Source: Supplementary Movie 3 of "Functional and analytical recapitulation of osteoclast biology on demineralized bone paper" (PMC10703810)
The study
The authors compare culture surfaces for growing and assaying osteoclasts, the multinucleated cells that break down bone. They make a thin demineralized bone slice, let osteoblasts remineralize it, then remove those cells (RdBP).

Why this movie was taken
To compare RdBP with existing surfaces under time-lapse. Mouse bone marrow monocytes are cultured with RANKL and M-CSF to induce osteoclasts. Four panels: top left TCP, plain tissue culture plastic (no mineral); top right HP, hydroxyapatite-coated plastic; bottom left BP, plastic carrying human bone particles; bottom right RdBP. TCP, HP and BP are transmitted light (grey). RdBP is fluorescence: green is calcein bound to calcium mineral, so local green intensity reports mineral. The monocytes in this experiment come from eGFP mice; whether they add to the green here is not stated. Each panel has its own clock in hours, and the clocks do not run in step: in the last frame TCP reads 44.0, HP 31.0 and RdBP 42.56 (BP hard to read). Frame interval is not stated. Scale bars 200 µm.

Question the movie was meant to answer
How do the cells and the surface beneath them change over time on each substrate, if at all?

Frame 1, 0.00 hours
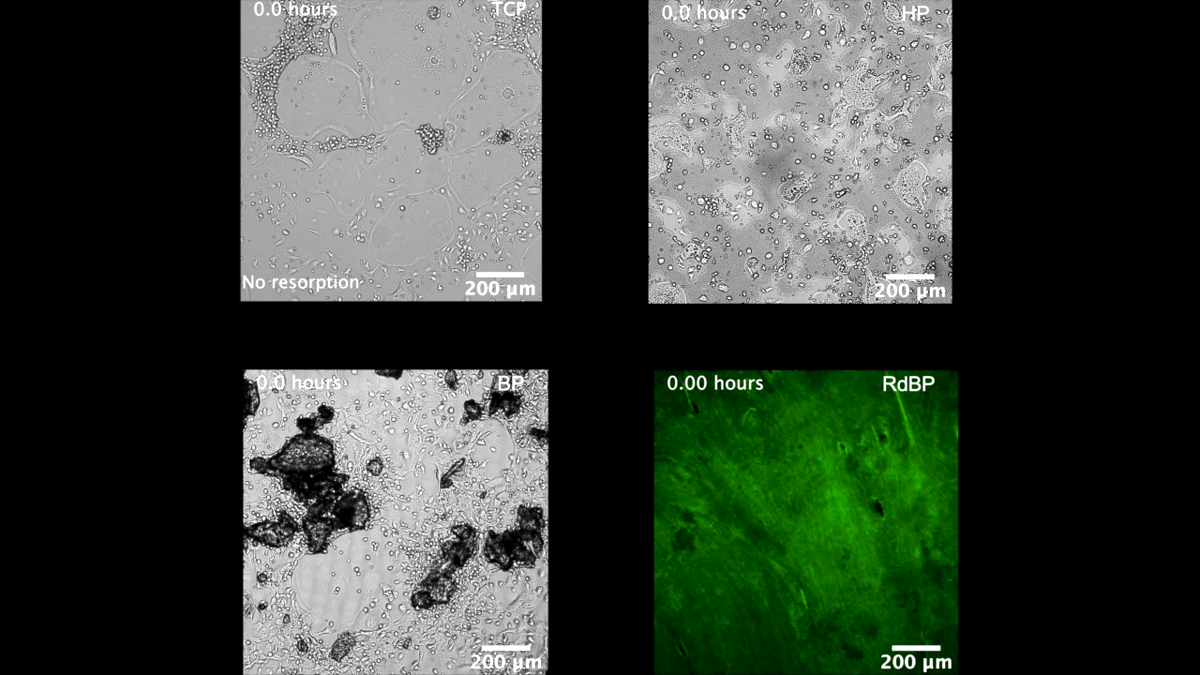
Osteoclasts form when M-CSF keeps monocytes alive and RANKL drives them to differentiate and fuse. On mineral, an osteoclast normally clamps down with an actin ring, then pumps acid and secretes cathepsin K beneath itself, dissolving mineral and digesting collagen. The four surfaces test how far this programme depends on what lies below.

Clock zero is not the start of differentiation, because fusion is already advanced on three surfaces. On plastic, osteoclasts have flattened into thin sheets several hundred micrometres wide, with unfused, rounded cells packed between their margins; there is no mineral for them to resorb. On hydroxyapatite the osteoclasts are smaller, with granular centres, and many sit in or beside pale patches, probably coating already dissolved. Among the bone particles, mononuclear cells crowd the plastic, and at least one very large osteoclast appears spread on the plastic rather than on bone, whose opacity hides any cells on top.

On RdBP, calcein marks a nearly continuous mineral layer, its streaks probably following the underlying collagen. Its unevenness may reflect patchy osteoblast deposition. The few dark gaps could be native pores, unmineralized spots or early pits; only their growth would point to resorption. No osteoclast can be identified there yet.

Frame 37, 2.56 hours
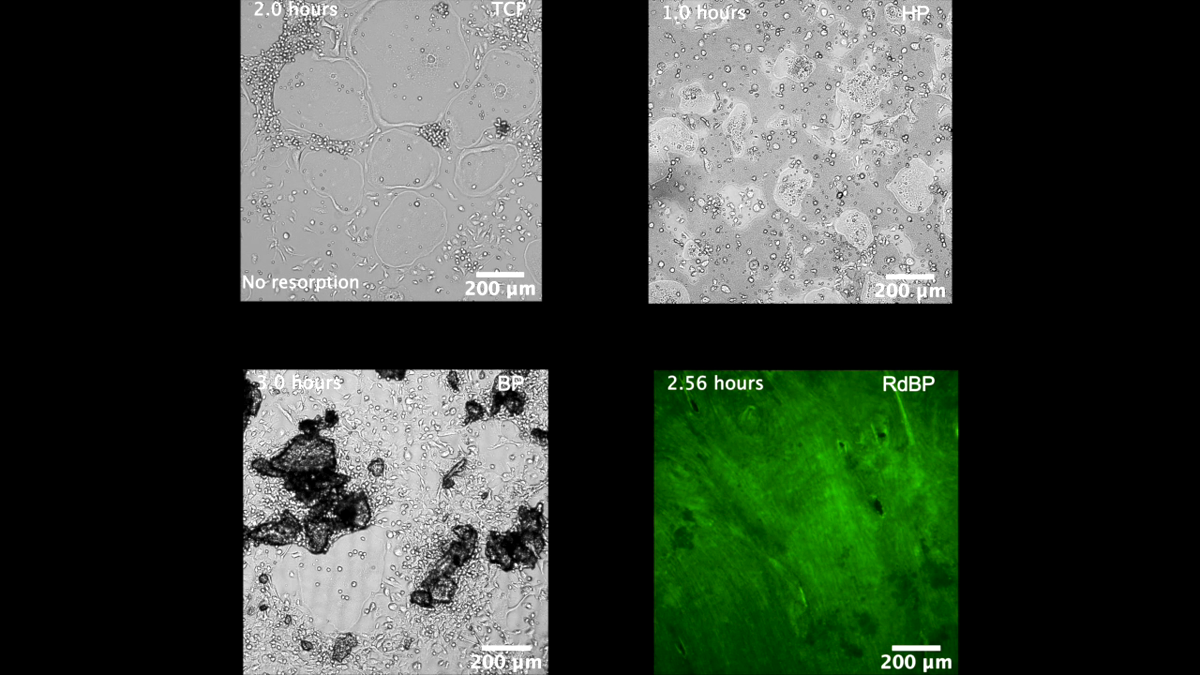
Osteoclasts are actively reshaping on all three transparent surfaces, by remodelling their actin-rich edges, while on RdBP the first new mineral loss is already appearing. On plastic, over two hours, the sheets resolve into discrete rounded cells with thick, ridged margins, some separated by widening gaps. Probably actin is reorganizing into a peripheral podosome belt, the form osteoclasts take on glass rather than apatite (PMC5979552); fusion is not needed to explain it.

On hydroxyapatite, compact, granular osteoclasts flatten and broaden within an hour, most clearly near the centre. The cell-free pale patches barely grow, so most of the change is spreading, although dissolution beneath the pale cells cannot be judged. Among the bone particles, the large osteoclast advances outward to the left and another sheet widens, while the bone outlines hold: growth is across plastic.

On RdBP, small calcein-poor spots, roughly 20-40 µm across, appear beside existing dark patches at the lower right, probably the first resorption events by unseen osteoclasts. The remaining layer brightens slightly, which alone cannot show mineral gain, and the narrow gaps keep their outlines. A ring tens of micrometres across stays in place; it could be an eGFP-positive osteoclast or surface relief.

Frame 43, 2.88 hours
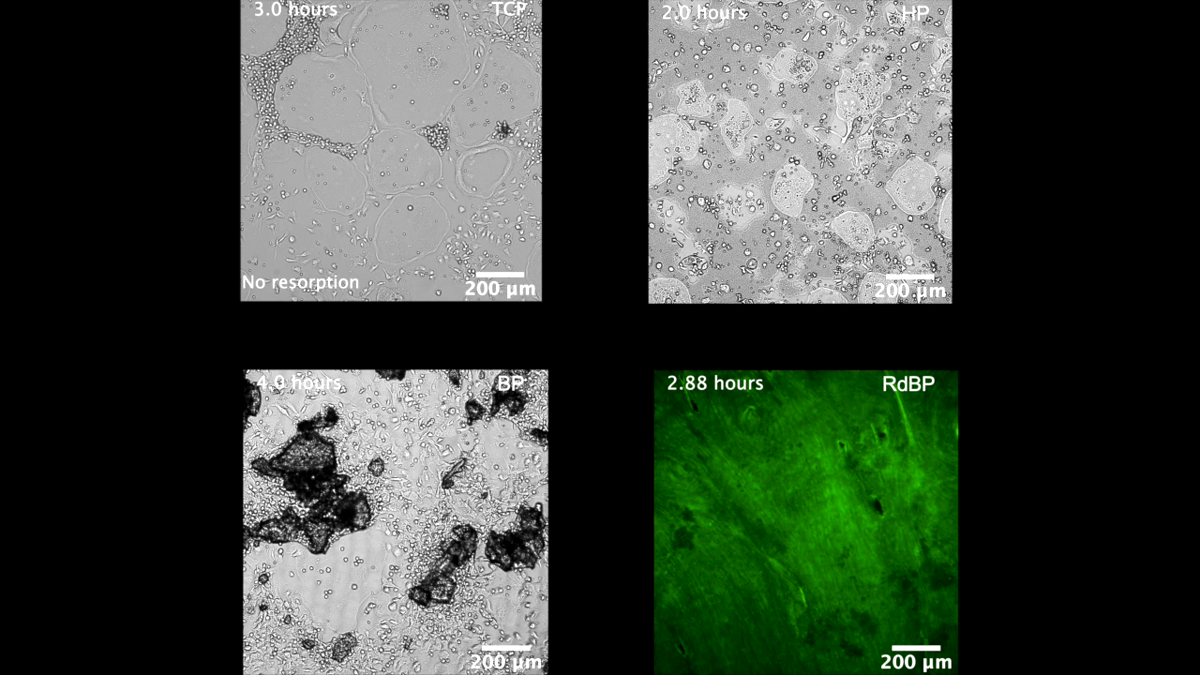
Osteoclasts keep remodelling their edges. On plastic, over an hour, some of the thick ridges where neighbouring sheets meet thin out while others persist, and the sheets stay separate. One smaller osteoclast draws in to a rounder form inside a broad rim, probably by actomyosin contraction. Because ridges come and go within an hour at single edges, they are probably ruffled or folded margins as much as stable podosome belts.

On hydroxyapatite, spreading continues. Angular or tailed osteoclasts become fuller and smoother-edged, and their granular centres thin, although sharper focus may exaggerate this. The cell-free pale patches keep their earlier extent, so no osteoclast is visibly enlarging those; coating under the spreading cells cannot be seen.

Among the bone particles, the giant osteoclast holds its territory while a small fragment above the main cluster shifts, perhaps tugged by cells or simply loose. On RdBP, only about 20 minutes pass. The ring and narrow gaps stay put, while the small spots at the lower right look somewhat darker. Local dissolution is probably continuing there, but a contrast change between these two frames exaggerates it.

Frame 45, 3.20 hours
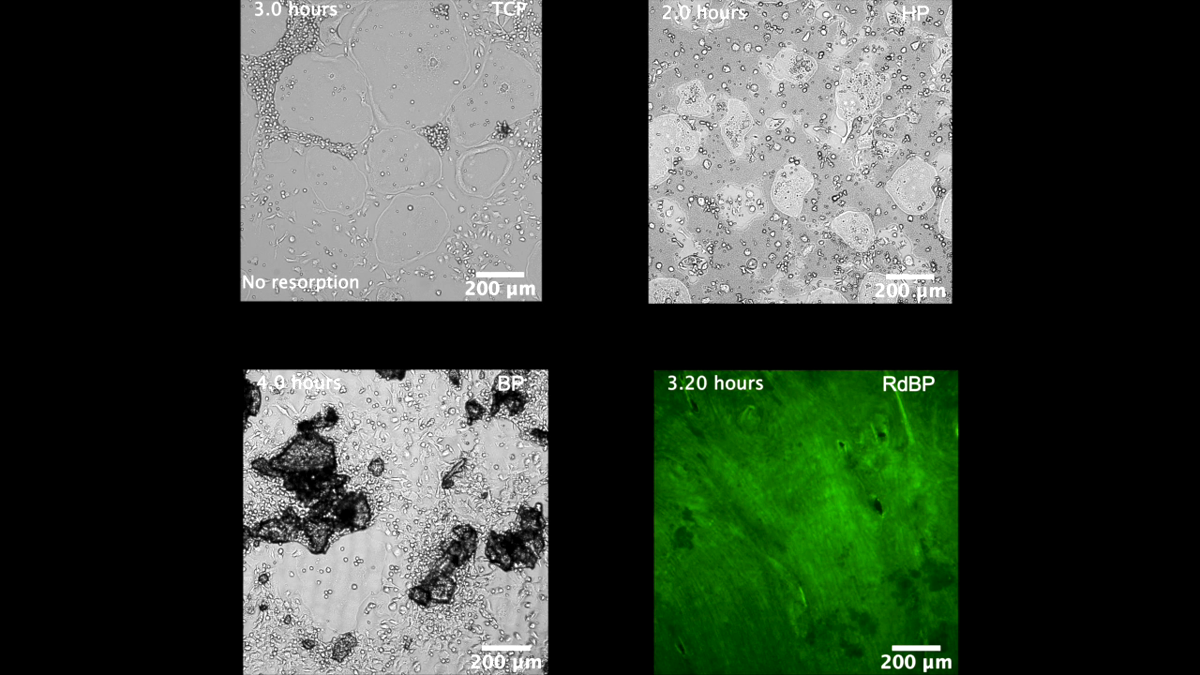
Osteoclasts on RdBP make almost no measurable headway in these 19 minutes, but the few small changes fall where loss had already begun. At the lower right, the cell-sized dark spots persist and thicken slightly at their margins, while the narrow gaps and the broader calcein-poor patches elsewhere keep their outlines. That is the pace expected of resorption: in other work, osteoclasts on bone extend a trench at only about 2 µm per hour (PMC5482982), although a thin mineral layer could be stripped faster. Most of the unseen osteoclasts may still be fusing or sealing onto the surface.

Calcein brightens slightly and diffusely across much of the layer. New mineral is an unlikely cause, since the osteoblasts that deposited it have been removed; a small focus or illumination change is likelier. The ring persists in place without spreading or migrating, which leans towards surface relief but does not exclude a stationary osteoclast.

The cells on plastic, hydroxyapatite and bone particles are shown at the same time points as before, so their apparent stillness says nothing about their behaviour.

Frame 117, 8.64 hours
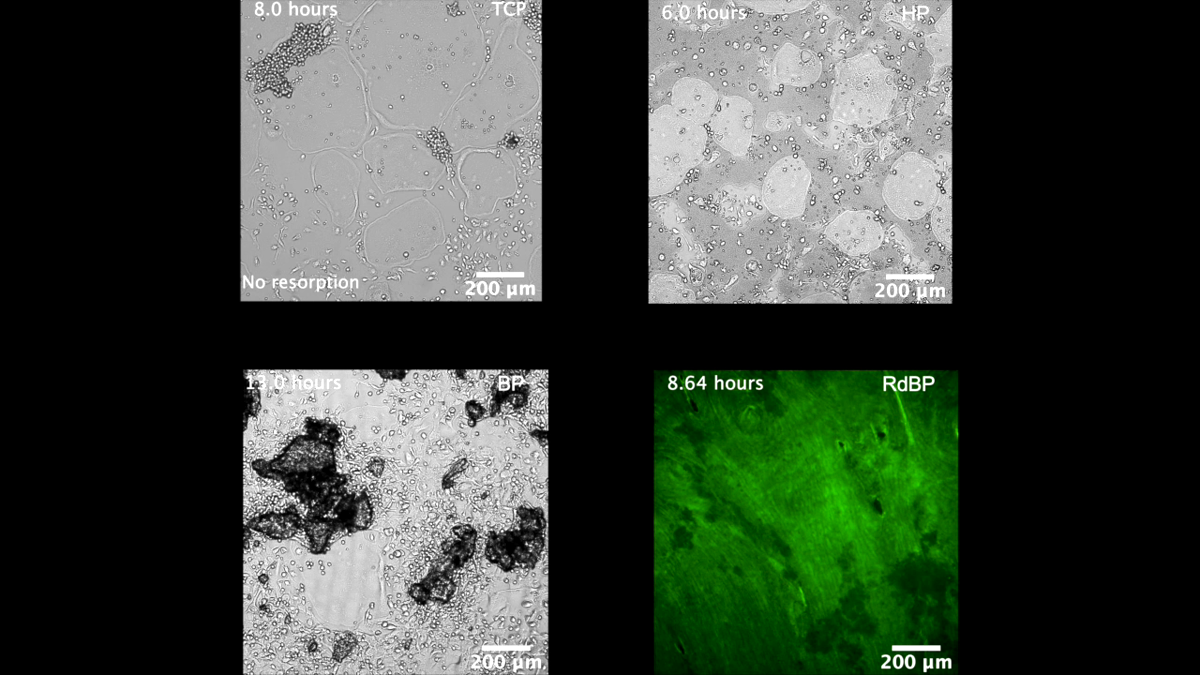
Osteoclasts on RdBP are now resorbing mineral on a wide scale. Over about five hours, the calcein-poor patches spread and merge at roughly 25,000 µm² per hour across the field while neighbouring mineral stays bright, and new dark spots appear along a diagonal band between them and beside the ring. General dimming would not be so patchy, so local acid dissolution is the likeliest cause, although the osteoclasts themselves cannot be made out. The narrow gaps hold their outlines and are probably native pores.

On plastic, monocytes withdraw from between the sheets and condense into a tight aggregate, the tail collapsing within about an hour. Several sheets redraw their borders, probably through adhesion loss and contraction.

On hydroxyapatite, osteoclasts lose their granular centres and spread into smooth discs, some abutting without clear fusion. They look as pale as the cell-free patches beside them, so they may lie over dissolved coating, but their own paleness prevents proof. Among the particles, the giant osteoclast narrows by about a quarter and loose bone pieces shift, which is not evidence of resorption.

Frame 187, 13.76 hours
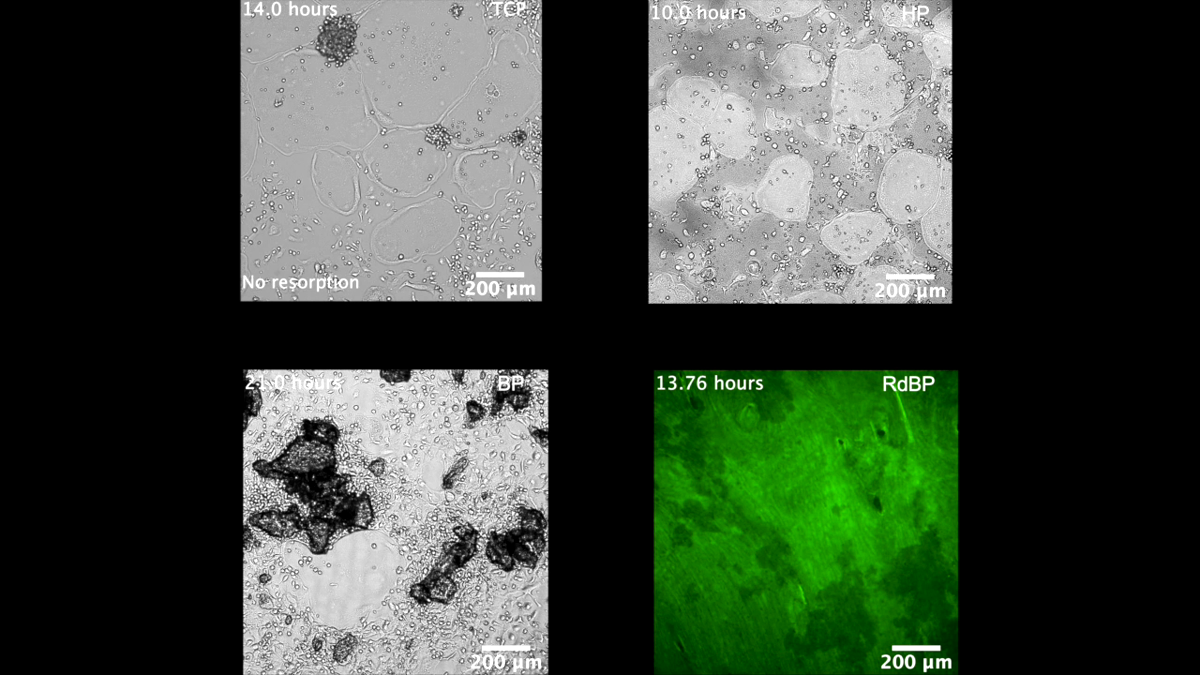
Osteoclasts on RdBP are probably extending resorption sideways, so mineral is lost at moving fronts rather than faded evenly. Over five hours the calcein-poor patch beside the ring advances by tens of micrometres with a scalloped margin, while patches on the opposite side of the layer grow and join. Mineral just outside stays bright, as expected if each sealed zone confines its acid. The lobes probably mark successive or neighbouring resorption sites, but the cells remain unseen. The ring stays fixed beside the advancing front, further favouring surface relief.

On plastic, monocyte clusters keep compacting. The smaller tightens first, then the larger pulls into a near-sphere within about an hour, so cell-cell cohesion and contraction probably outcompete adhesion to plastic.

Among the particles, the giant osteoclast narrows, then re-spreads beside the bone. One of the smallest bone fragments, in a crowd of cells nearby, loses its dark core and leaves a pale remnant, a likely sign of dissolution. On hydroxyapatite, the central osteoclast spreads outward without a lasting retreat, pressing against an older cell-free patch that stays pale; passing blurred shadows are probably floating material.

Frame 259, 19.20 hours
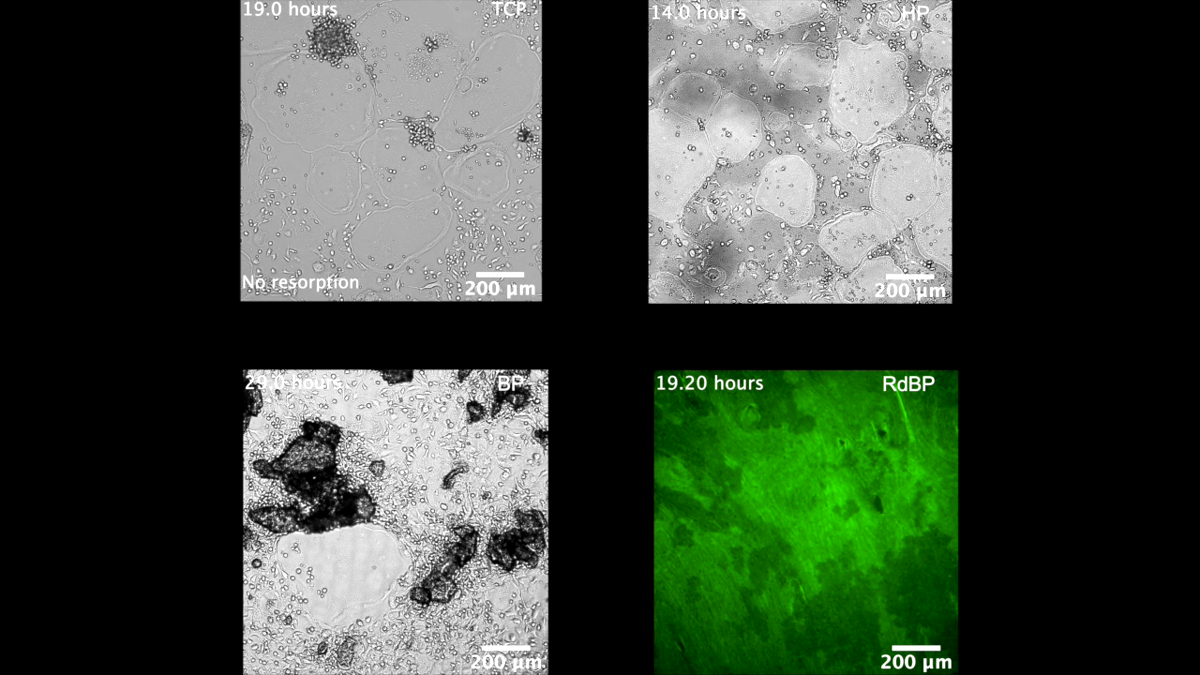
A giant osteoclast on plastic, roughly 500 µm across, breaks down. Intact at 15 hours, it frays along its upper margin at 16, gathers a granular, vacuole-like mass at its centre at 17, and by 19 has lost most of its outline, leaving residue among small cells. Detachment or death fits better than retraction, because no smaller rounded sheet remains. Its neighbours survive: folded margins flatten and a narrow osteoclast widens, while monocyte aggregates loosen.

Osteoclasts on RdBP probably keep widening their resorption fields, at about 29,000 µm² per hour. Calcein-poor areas beside the ring and along the left side enlarge, the large field broadens with a lobed edge, and a mottled patch appears between the narrow gaps. Nearby mineral stays bright and the gaps keep their shape, so local dissolution still fits better than fading.

On hydroxyapatite, the central osteoclast grows without exposing grey coating. The pale patch beside it holds only small cells yet stays pale, supporting coating already dissolved.

Among the particles, the giant osteoclast re-spreads as a bone prong shifts out of its indentation; cell traction could have moved it, but loose bone could also settle.

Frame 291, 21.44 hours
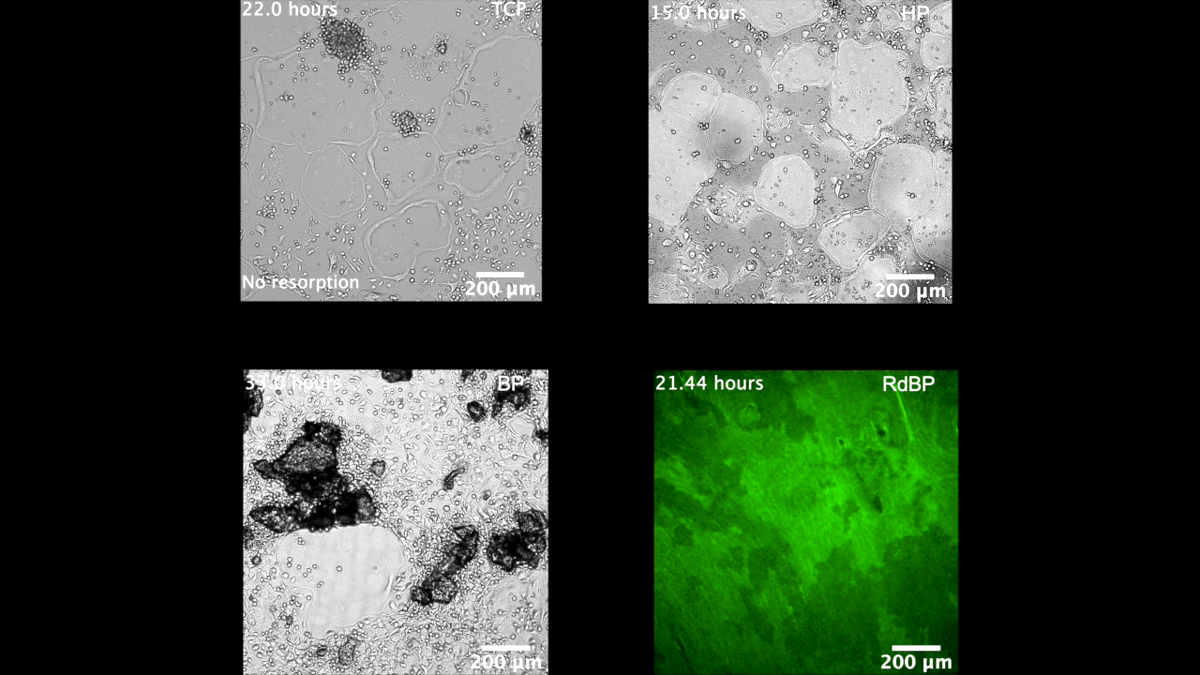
Osteoclasts on RdBP are probably still widening their resorption fields, but more slowly, at about two-thirds of the preceding rate. Over about two hours, the mottled calcein-poor patch between the narrow gaps thickens toward the lower gap, the small island beside it broadens, and the bright strip between the two largest fields narrows. Bright mineral alongside argues against general fading. Resorption may be undercutting the gap margins, although the cells remain unseen.

On plastic, osteoclasts switch from spreading to retraction. The smaller right-hand sheet narrows first. By 22 hours the central and lower sheets have also pulled inward behind thick folded rims, probably because actomyosin tension exceeds edge adhesion. The central monocyte cluster loses its tail and rounds up, so spreading and contraction alternate without any mineral.

Among the particles, the giant osteoclast bulges slightly and then settles into a smoother outline, still spread against a large bone block that shows no visible erosion. On hydroxyapatite, only one hour passes: osteoclasts largely hold their territories, and the changing shading comes from drifting out-of-focus shadows, not mineral loss.

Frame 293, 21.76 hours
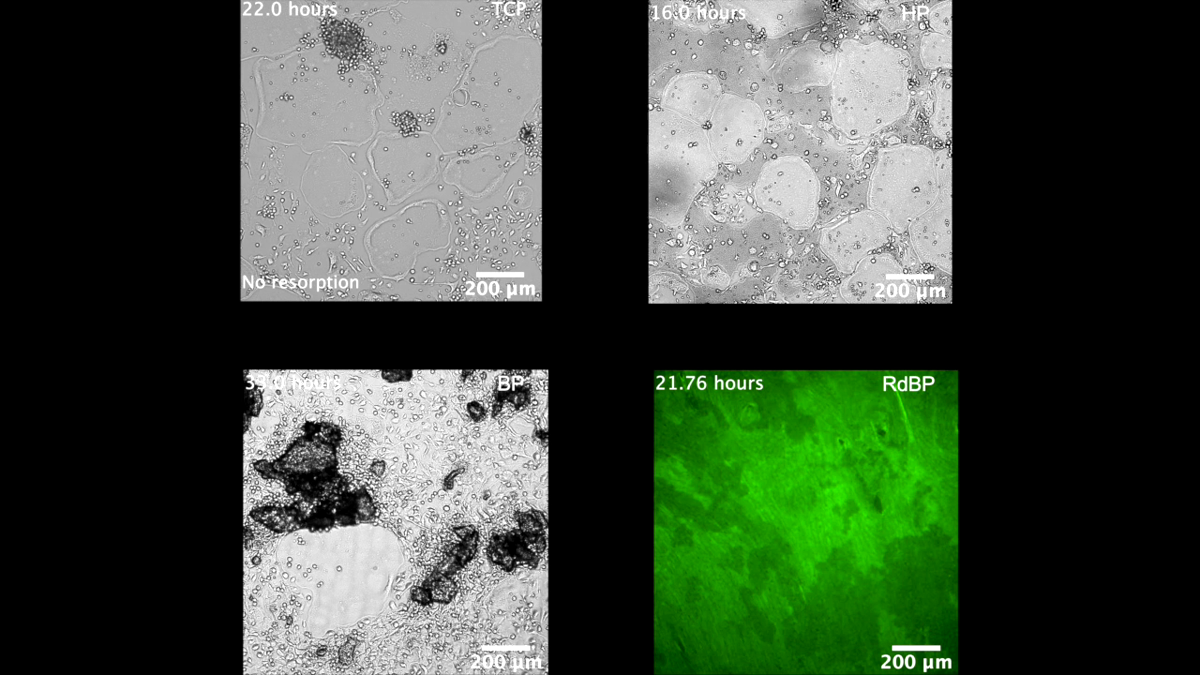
Osteoclasts on hydroxyapatite are adjusting their edges within largely fixed territories during the one hour that panel advances. The upper-right osteoclast draws in its ragged lower margin by tens of micrometres and becomes rounder, while the central one holds or bulges slightly. Probably actin-driven protrusion and actomyosin retraction are running at different points along the edge. The ground given up by the retracting margin does not return to the grey of untouched coating: it stays pale among thin, elongated small cells. That fits coating already dissolved there, though remaining thin cell processes could add to it. In the upper-left group, thin borders separate neighbouring osteoclasts that meet at a small cell clump, so they remain in contact without having fused; a drifting shadow had probably helped hide one border.

On RdBP, 19 minutes bring no measurable advance. The calcein-poor fields, the mottled patch between the narrow gaps and the ring keep their outlines. That fits resorption fronts moving over hours and does not mean they have stopped. Plastic and bone particles are shown at unchanged time points, so they add nothing here.

